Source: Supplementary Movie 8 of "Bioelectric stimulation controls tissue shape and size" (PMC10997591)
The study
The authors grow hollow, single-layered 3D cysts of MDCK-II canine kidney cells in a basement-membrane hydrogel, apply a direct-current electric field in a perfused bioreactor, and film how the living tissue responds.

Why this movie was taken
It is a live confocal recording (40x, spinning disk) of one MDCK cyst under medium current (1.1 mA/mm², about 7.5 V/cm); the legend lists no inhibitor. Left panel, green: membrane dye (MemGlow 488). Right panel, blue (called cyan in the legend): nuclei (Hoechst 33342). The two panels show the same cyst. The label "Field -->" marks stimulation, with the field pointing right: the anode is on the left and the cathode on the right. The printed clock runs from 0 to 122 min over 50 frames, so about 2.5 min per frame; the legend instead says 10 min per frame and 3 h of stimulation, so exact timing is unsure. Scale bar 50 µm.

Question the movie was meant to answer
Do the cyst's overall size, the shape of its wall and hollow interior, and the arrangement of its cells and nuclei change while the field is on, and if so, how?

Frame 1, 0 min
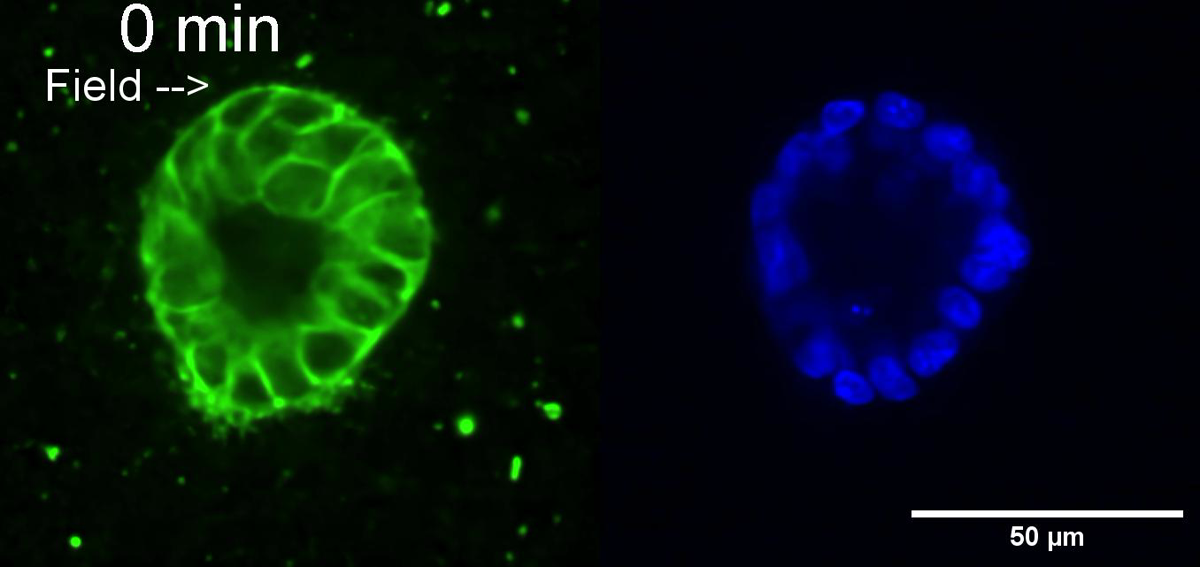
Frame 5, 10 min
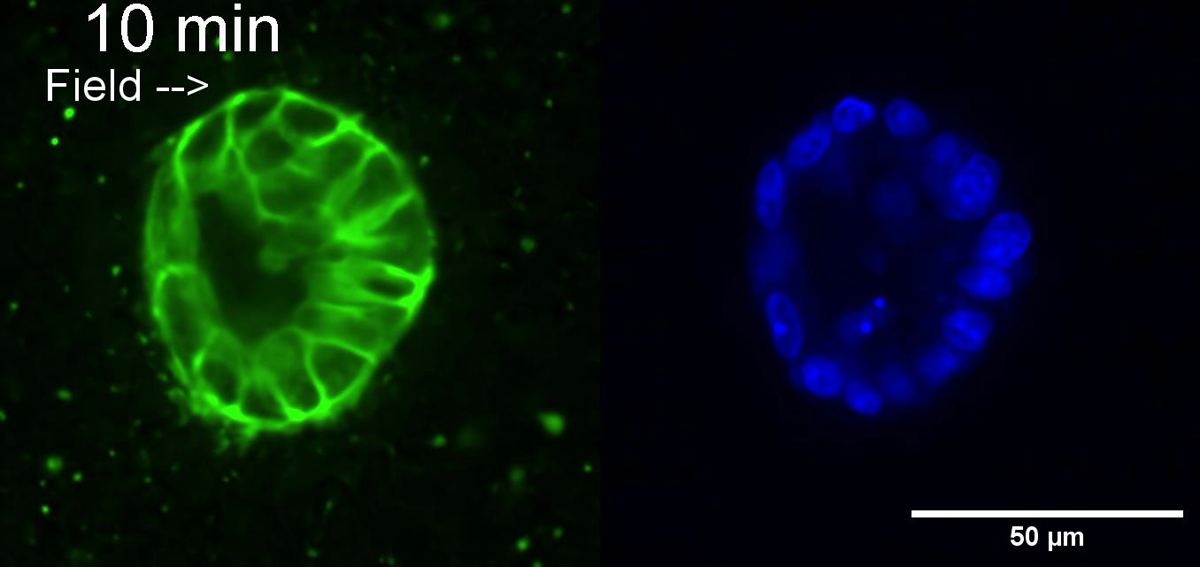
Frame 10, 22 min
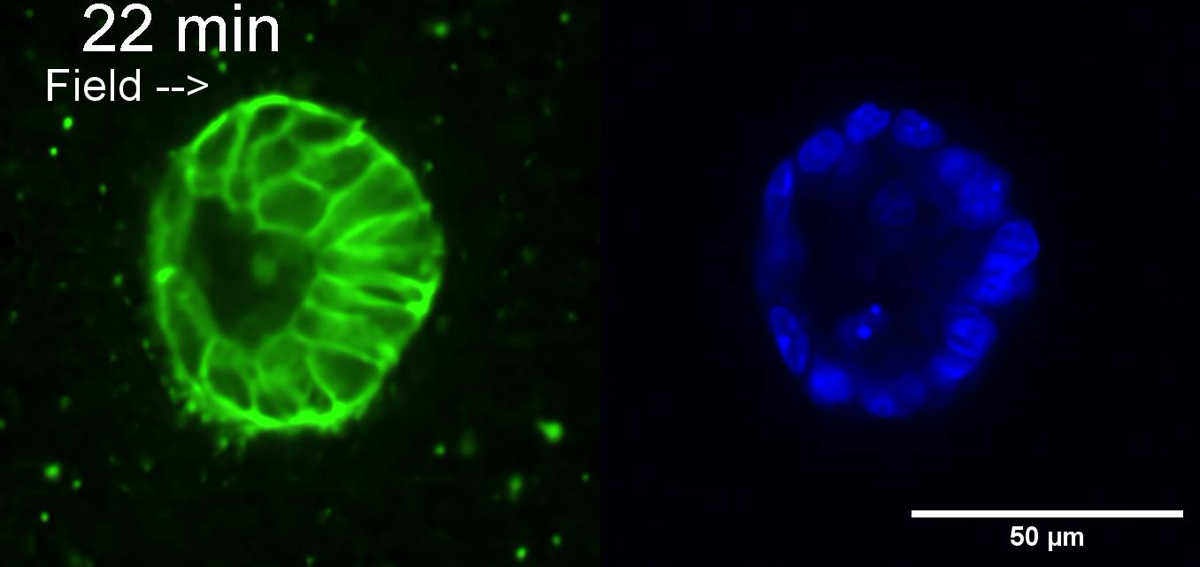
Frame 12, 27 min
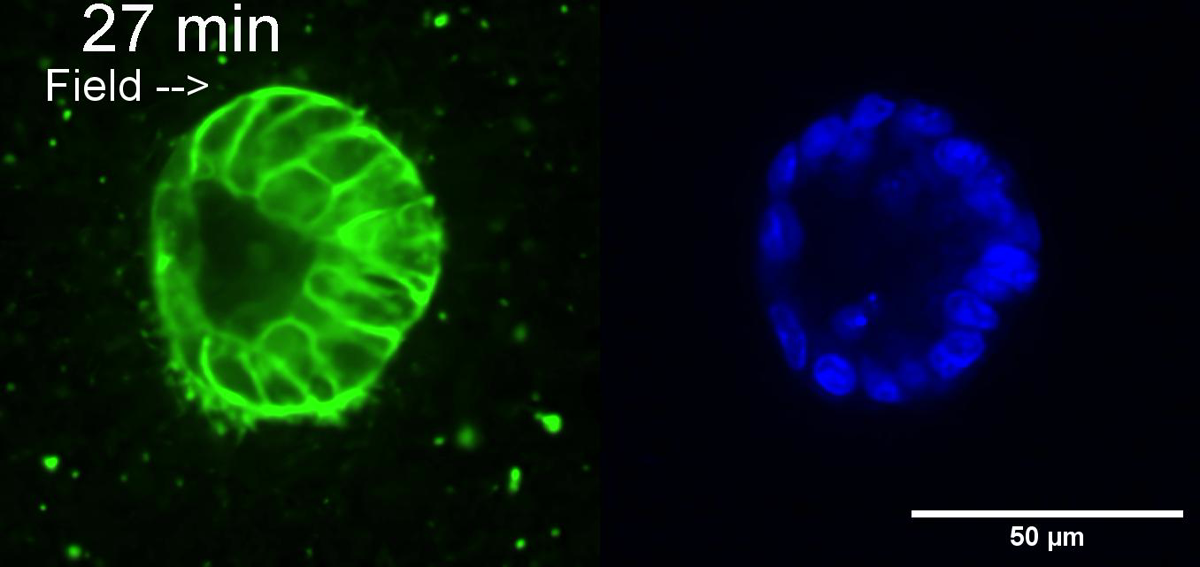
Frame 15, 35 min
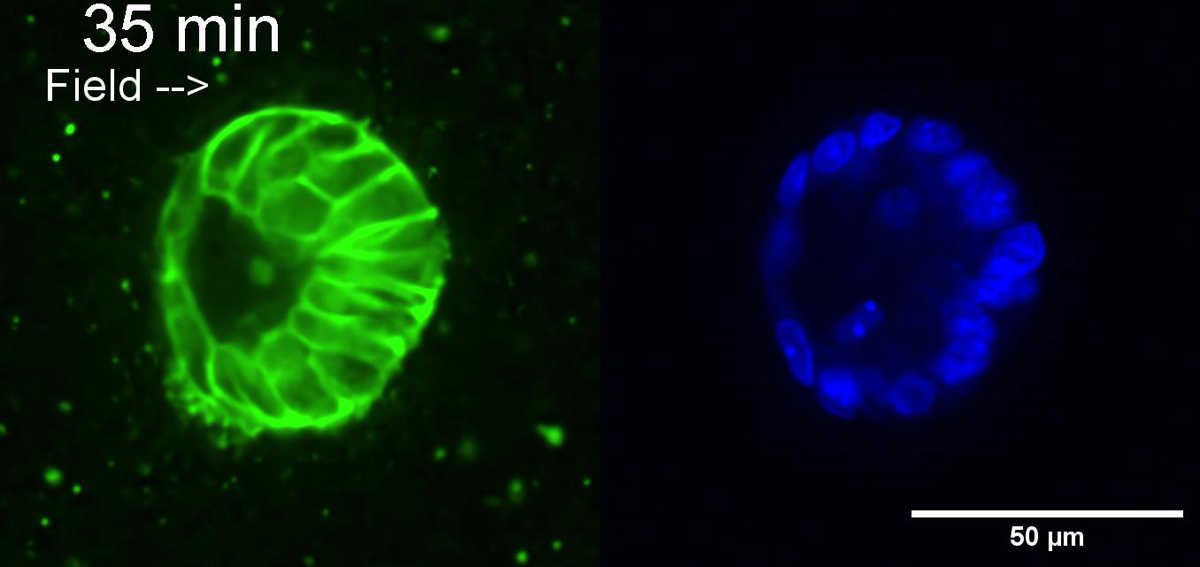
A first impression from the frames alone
A sealed cyst becomes strongly lopsided along the field without inflating. Seen: the anode-facing wall thins from about 13 µm to 4-5 µm by 52 min, while cathode-facing cells grow from about 15-20 µm to 35 µm or more. The central lumen becomes a small anodal crescent, yet the outline stays about 52-56 µm wide. Frame 12 shows an elongated gel spot that is also sharp in frame 1, so these two frames are probably close to plane-matched, and the asymmetry is already clear between them. Inference: the field can redistribute tissue within a closed epithelium separately from lumen inflation, probably by cathodal crowding; opposite effects on cell volume or ion flux at the two poles remain possible.

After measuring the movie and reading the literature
Electric field skews a cyst without inflating it
In an electric field, a hollow ball of kidney cells thins on the positive-electrode side and thickens on the negative-electrode side without growing, which is the result the authors themselves made this movie to show.

The first reader's observation is right, and it is the point for which the authors published this movie. The limits come first: this is one cyst in one optical section, with no field-off period, so volumes and cause are not tested by this movie alone.

In it, a closed MDCK cyst becomes lopsided along the field. On the midline, the anode-facing wall falls from 16.6 to 6.3 µm by 52 min and 5.5 µm at the end; my outline lies slightly outside the cyst, so true values are a little lower. The cathode-facing tissue rises from 21.8 to 38.9 and then 45.4 µm. The lumen centroid moves from 2.6 to 18.3 µm towards the anode, while section area changes by only about 4%.

The nuclei show how. In an angular kymograph, the peripheral band streams towards the cathode on both flanks, clockwise above and counterclockwise below, in 6 of 6 sectors, by 7-36°. Whole-cyst rotation in the plane cannot do this. Cruder half-cyst counts agree up to 87 min (12/24) but fall back to 17/22 at the end.

Focus drift is real: speckle correlation drops to 0.52 between frames 1 and 22. It recovers to 0.83 for frames 1 and 12, and 0.89 for 12 and 50, and asymmetry grows across both pairs. The dye brightens and saturates late.

Among five other movies, 3 show clear asymmetry. In Movie 7 the thick side swaps with field reversal and relaxes after field off; Movie 2 is asymmetric while inflating; PI3K-inhibited Movie 12 thickens on the opposite side. Movie 1 is nearly isotropic and blebbistatin Movie 6 inflates with weak asymmetry. No other drug-free movie I opened repeats the non-inflating form. Cathodal migration and crowding is the best explanation; polar cell-volume changes may contribute.

The source paper reports all of this, citing this very movie, with Figures 4 and 5 and Supplementary Figs 14, 16 and 18. A later device paper repeats the asymmetry in MDCK cysts.

One nuance I did not find stated: in the plane, the lumen shrinks from 283 to 110 µm², with a net fall at 4 of 4 thresholds though not monotonically. Movie 12's lumen also almost vanishes, although its legend says inflating. Whether fluid is lost or the lumen leaves the plane cannot be told; z-stacks would decide. The finding is real, correctly interpreted and already published.

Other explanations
1. Tilt, rotation or focus drift. For: drift is real (frame 1 vs 22 correlation 0.52) and the first section grazes some cells obliquely. Against: near-plane pairs (1 vs 12, 0.83; 12 vs 50, 0.89) still change in the same sense; nuclei on the two flanks move in opposite rotational senses, which whole-cyst in-plane rotation cannot give; polarity follows the field in Movie 7. As main cause 4%; as a contributor to the size of the lumen-area loss, about 40%.

2. Opposite cell-volume or ion-flux changes at the two poles. For: cell volumes were not measured. Against: nuclei stream to the cathode and PI3K inhibition reverses polarity. As main cause 6%; a contribution is not excluded.

3. Passive electrokinetic or gel force. Against: hiPSC spheroids have opposite polarity and cell-free gels show no bias (the paper's evidence). 3%.

4. Pre-existing lopsidedness or dye brightening. Against: lumen offset starts at -2.6 µm and grows to -18.3 µm; the lumen shrinks at 4 of 4 thresholds. 2%.

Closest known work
PMC10997591 (source, opened): same cyst, same claim, same mechanism. Left over: only the in-section lumen shrinkage.

PMC13440421 (SCHEPHERD, opened in passages): nearest other paper. Same anode thinning and cathode thickening in MDCK cysts in a new device, there with rapid inflation; cites the earlier report.

PMC8962779 (not opened; opening seen): bioelectric steering of flat epithelial sheets.

PMC12238380 (not opened; opening seen): lumen nucleation and fusion in MDCK cysts and other systems; the opening mentions no electric field.

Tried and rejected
Automatic outlines in Movies 1 and 2 were pulled out by gel specks and label text, and the Movie 7 and 12 masks failed in some frames; those areas and widths are not used, and the movies are judged by eye. First gel registration hit its ±25 px limit and was redone wider. Half-cyst nuclear counts were too noisy late, so the angular kymograph was added. Six searches found no report of cyst asymmetry beyond the source and SCHEPHERD.

